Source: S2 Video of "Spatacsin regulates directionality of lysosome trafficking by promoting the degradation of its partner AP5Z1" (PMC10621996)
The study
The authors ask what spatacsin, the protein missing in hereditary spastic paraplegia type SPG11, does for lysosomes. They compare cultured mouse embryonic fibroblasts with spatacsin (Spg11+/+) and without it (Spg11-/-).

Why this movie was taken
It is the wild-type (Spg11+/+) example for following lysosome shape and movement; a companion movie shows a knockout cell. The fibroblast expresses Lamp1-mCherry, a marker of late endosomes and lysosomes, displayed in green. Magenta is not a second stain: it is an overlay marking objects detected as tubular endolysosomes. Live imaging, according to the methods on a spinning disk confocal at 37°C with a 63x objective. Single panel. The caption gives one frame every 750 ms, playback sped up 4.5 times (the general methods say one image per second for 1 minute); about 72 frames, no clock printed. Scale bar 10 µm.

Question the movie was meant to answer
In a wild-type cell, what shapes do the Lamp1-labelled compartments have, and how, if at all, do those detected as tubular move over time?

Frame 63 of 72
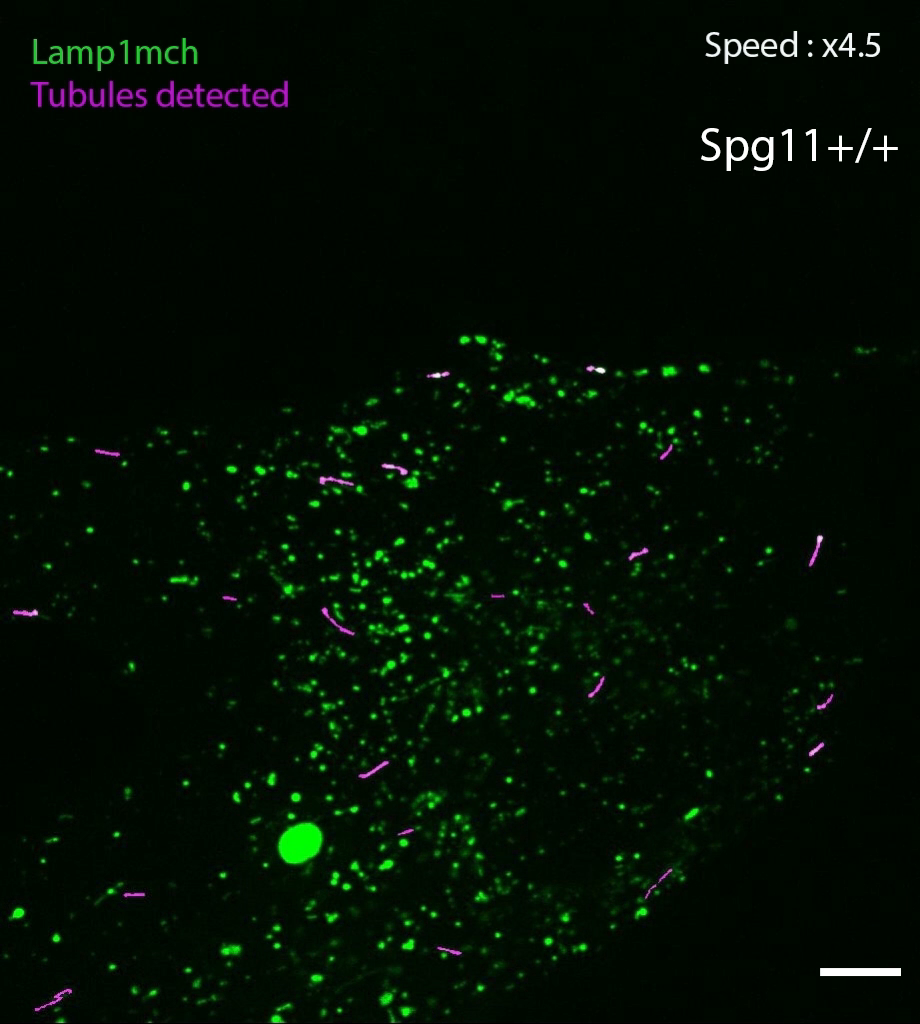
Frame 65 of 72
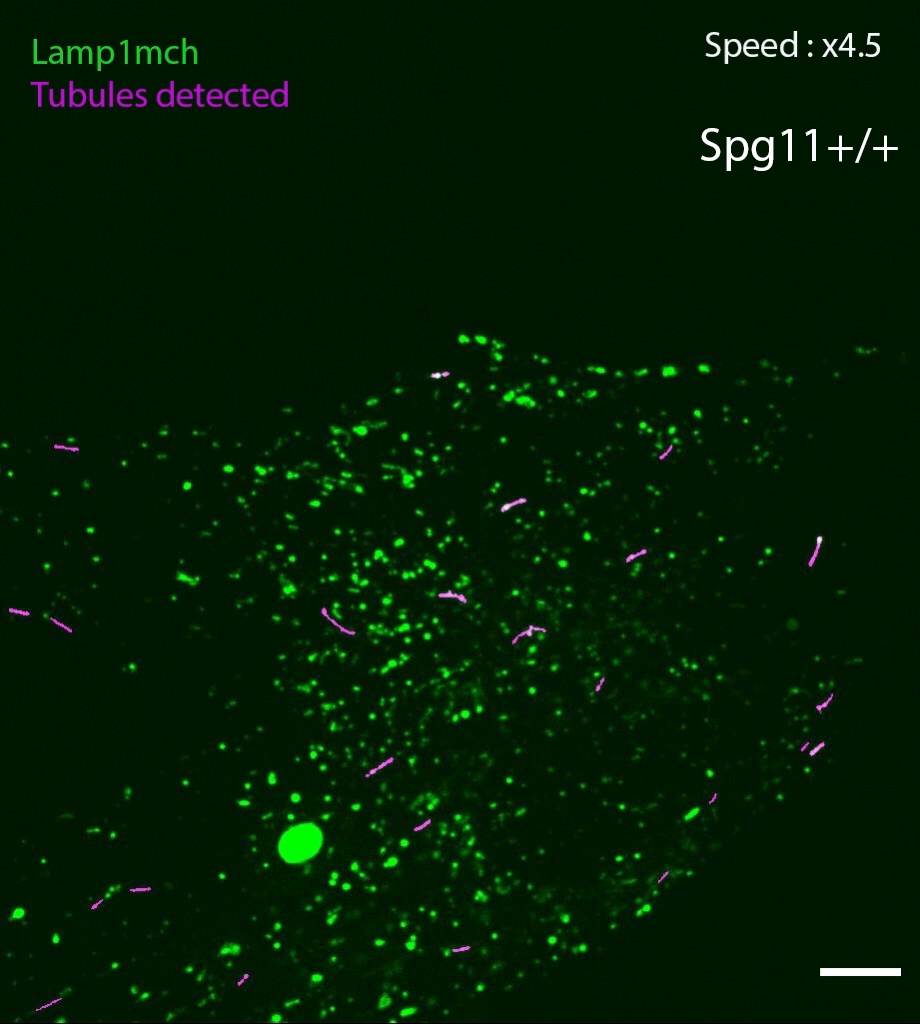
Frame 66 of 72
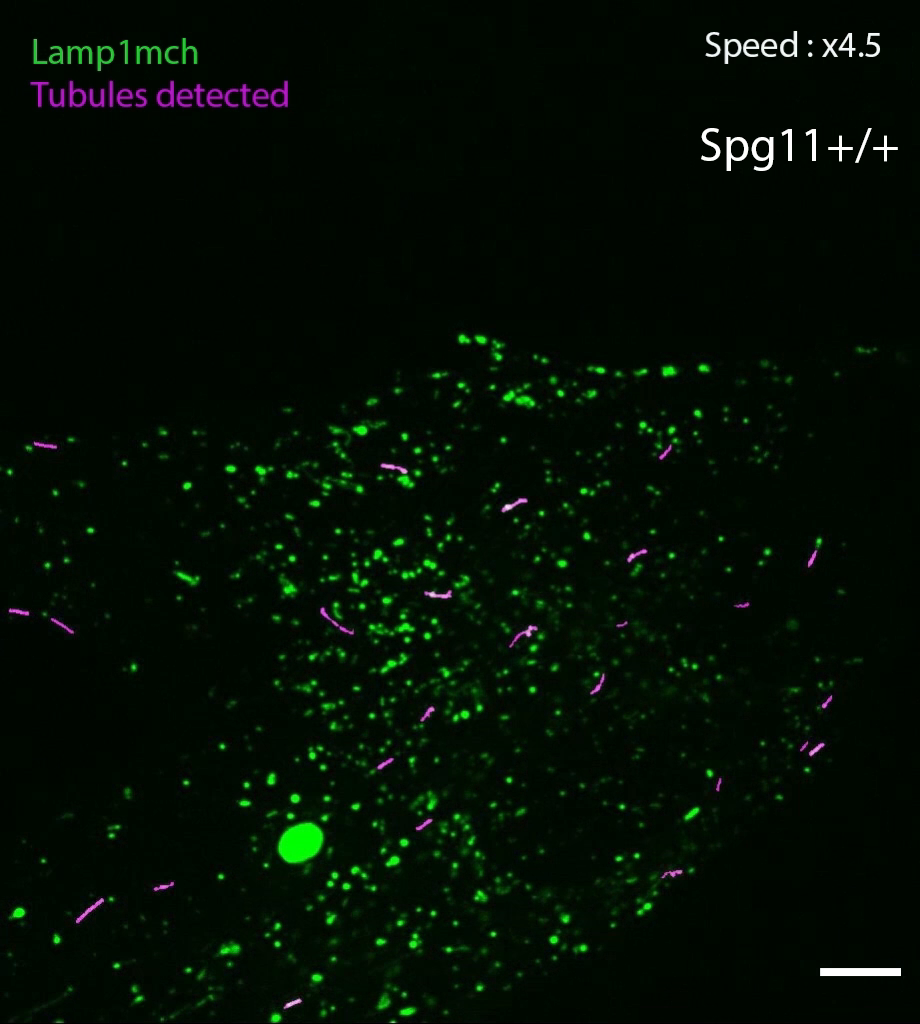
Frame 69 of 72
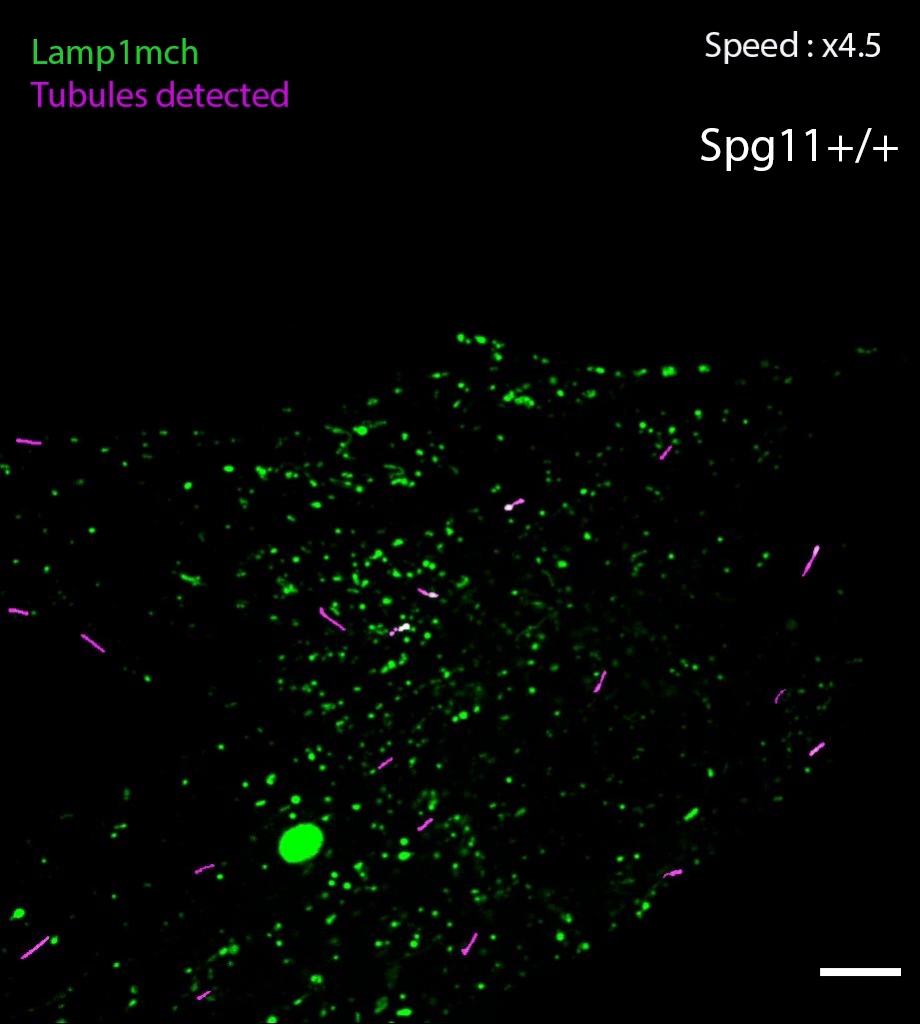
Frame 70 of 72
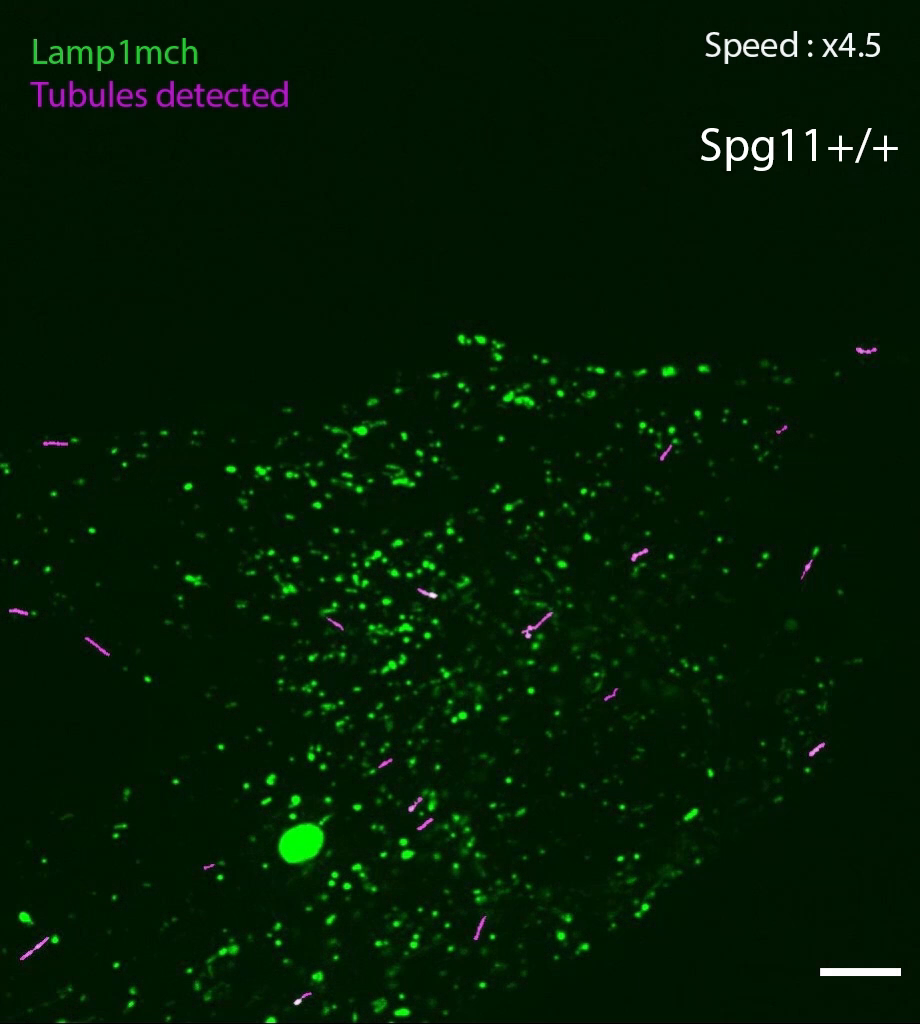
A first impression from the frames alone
A tubule pulls its parent endolysosome about 1 µm, breaks free, and the parent springs back. Seen: the thread lengthens inward, the bright body shifts after it, a gap opens within one interval, and the body returns near its old place over 2-3 s while the outer tubule stays parked. Inference: the two were joined under tension, and something elastic held the body in place. The return takes seconds. That suggests a viscoelastic anchor (tether, ER contact, cytoskeletal cage) and not only membrane recoil. It is the best fission candidate in the movie, and the recovery curve could measure how firmly a lysosome is anchored. Release of a tight contact remains possible.

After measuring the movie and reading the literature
Small lysosome follows a departing tubule, then returns
Once, in one of 19 departures of a tubule from beside a round lysosome in one mouse fibroblast, the small lysosome moved about 1 µm with the tubule and went back over about 3 seconds, with a return that looks less like an elastic spring than like ordinary motor-style movement; its cause was not tested.

What could not be tested comes first. The movies have no microtubule, motor, lumen or second membrane marker and one frame per 0.75 s, so fission, an anchor and motor transport are all inferences.

The event itself is real, once, in one cell. At the left edge of the wild-type cell a thin Lamp1 tubule reaches inward from a small bright body at the end of a parked tubule. Between frames 64 and 65 the body moves about 1.2 µm inward and a gap opens behind it. By frame 69, 3.0 s later, it is back beside the parked tubule, which has not moved, while the inward tubule travels on. Drift is negligible. Among 19 distinct departures of a tubule from an isolated round spot in this movie, this is the only one followed by a return; the other 18 spots stayed within 2 px.

The reading as rupture and elastic spring-back is weak. The thread is already about 26 px past the body at frame 64 and 24-29 px when free, so it translates and does not visibly stretch in the decisive interval. The return speeds up, 0.29 to 0.82 µm/s, and then stops, whereas a spring in viscous cytoplasm should slow down. Constant speed then stop fits better, and simulated recoils seldom gave so large a difference: 0-0.7% at 1 px noise, up to 3.3% at 1.3 px. Yet a recoil delayed by one frame still passes a goodness-of-fit test at 1 px noise (p = 0.12), so it is not excluded.

Ordinary alternatives exist. In frames 51-55 a satellite lysosome came back along the same line with no freed tubule, though more slowly. Excursions of 1-2 µm with return occur in about 1% of tracks in wild-type and knockout, mostly far from detected tubules; these were not inspected individually. In S1 a tubule slides past a still lysosome, leaves a gap, and the lysosome then follows it forward. S3 offered no departure to test.

Against pure coincidence, the body moved in the same interval as the tubule, and spontaneous excursions are uncommon. Brief coupling, by membrane or tight contact, followed by active return is therefore my leading account, at about 0.42, with coincidence at 0.18 and elastic recoil at about 0.15.

The source figures for this experiment (Figs 2, 3, 7 and S2) report numbers and speeds of tubular lysosomes, not this. The nearest paper opened shows motor-driven reversals of vesicles in vitro (PMC10662051). What is new is a single cellular example. Faster raw imaging with a luminal dye and microtubule marker would decide.

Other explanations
1. Fission under tension, then recoil of an elastically anchored parent (the first reader). For: body and tubule advance together; return to nearly the starting place; parked tubule unmoved; delayed exponential passes chi-square at 1 px noise. Against: the accelerating return with an abrupt stop (four steps each larger than the last appeared in 1-5% of simulated recoils at 1 px noise); no visible stretch of the thread in the last interval; no second case in the other 18 of 19 departures. Those 18 do not test the anchor itself, because their spots were not seen to be pulled. About 0.15.

2. Passing tubule with coincidental movement of the body. For: constant thread length and the S1 example. Against: exact timing and the low base rate. About 0.18, included in the 0.60.

3. Identity swap: the frame-65 spot is not the frame-64 body. For: 10 px jump, satellites nearby. Against: nothing is left at x = 36 in frame 65. About 0.10.

4. Artefact. Drift is excluded. The overlay does create some apparent lengthening and breaks, as in frame 63 where a visible thread is not marked. About 0.05.

5. Other, for example actin- or ER-driven motion. Not testable here. About 0.10.

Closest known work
Nearest opened: PMC10662051 (in part). Vesicles carrying dynein and kinesin-3 in vitro show runs, pauses with elongation, and reversals, some instantaneous. Same: reversal along one track without an elastic anchor. Differs: purified system, no tubule leaving. What is left as new here is only one cellular example in which a reversal coincides with a tubule's departure.

PMC12459091 (in part): JIP4 and RILPL1 extend and retract lysosomal tubules by opposing motor force. Differs: damage-driven LRRK2 tubules; no parent displacement in passages read.

PMC5412567 (in part): ER contacts promote endosomal tubule fission through spastin and IST1. Differs: no parent recoil in passages read.

PMC8316374 (in part): SNX19 tethers endolysosomes to ER and restricts motility. Differs: no pull-release trace in passages read.

PMC3069964 (in part): spring-like motor linkage of melanosomes, confined after about 70 ms. Differs: much faster, perpendicular to the track.

PMC9845747 (review, in part): motor tug-of-war models and tubule fission in endosomes.

PMC4021352 and PMC4674899 (abstracts only): longitudinal tension supporting endosome fission; endosomes stalled and detached against an artificial elastic tether.

A recalled tug-of-war and endosome fission paper was not returned by search; a lead only.

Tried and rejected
Drift and repeated frames: rejected.
Exponential recoil: worse than constant speed then stop, also in simulation, but the delayed form is not excluded.
Brightness conservation across parting: cannot be run, because the overlay and display scaling alter green values.
Residual thread between body and tail at frame 65: green falls to 22 at its lowest, which body blur could nearly explain; no claim.
Second candidate parting near (411, 477), frames 26-33: too crowded to read; its tracked spot moved 1.3 px after three frames.
Excursion search as a detector of the focus event: not valid because of the 6 px link limit; base rate only.
Knockout comparison: not possible, 0 qualifying departures among 133 detected objects in S3.
Records in a check were not independent: 25 records are 19 departures.

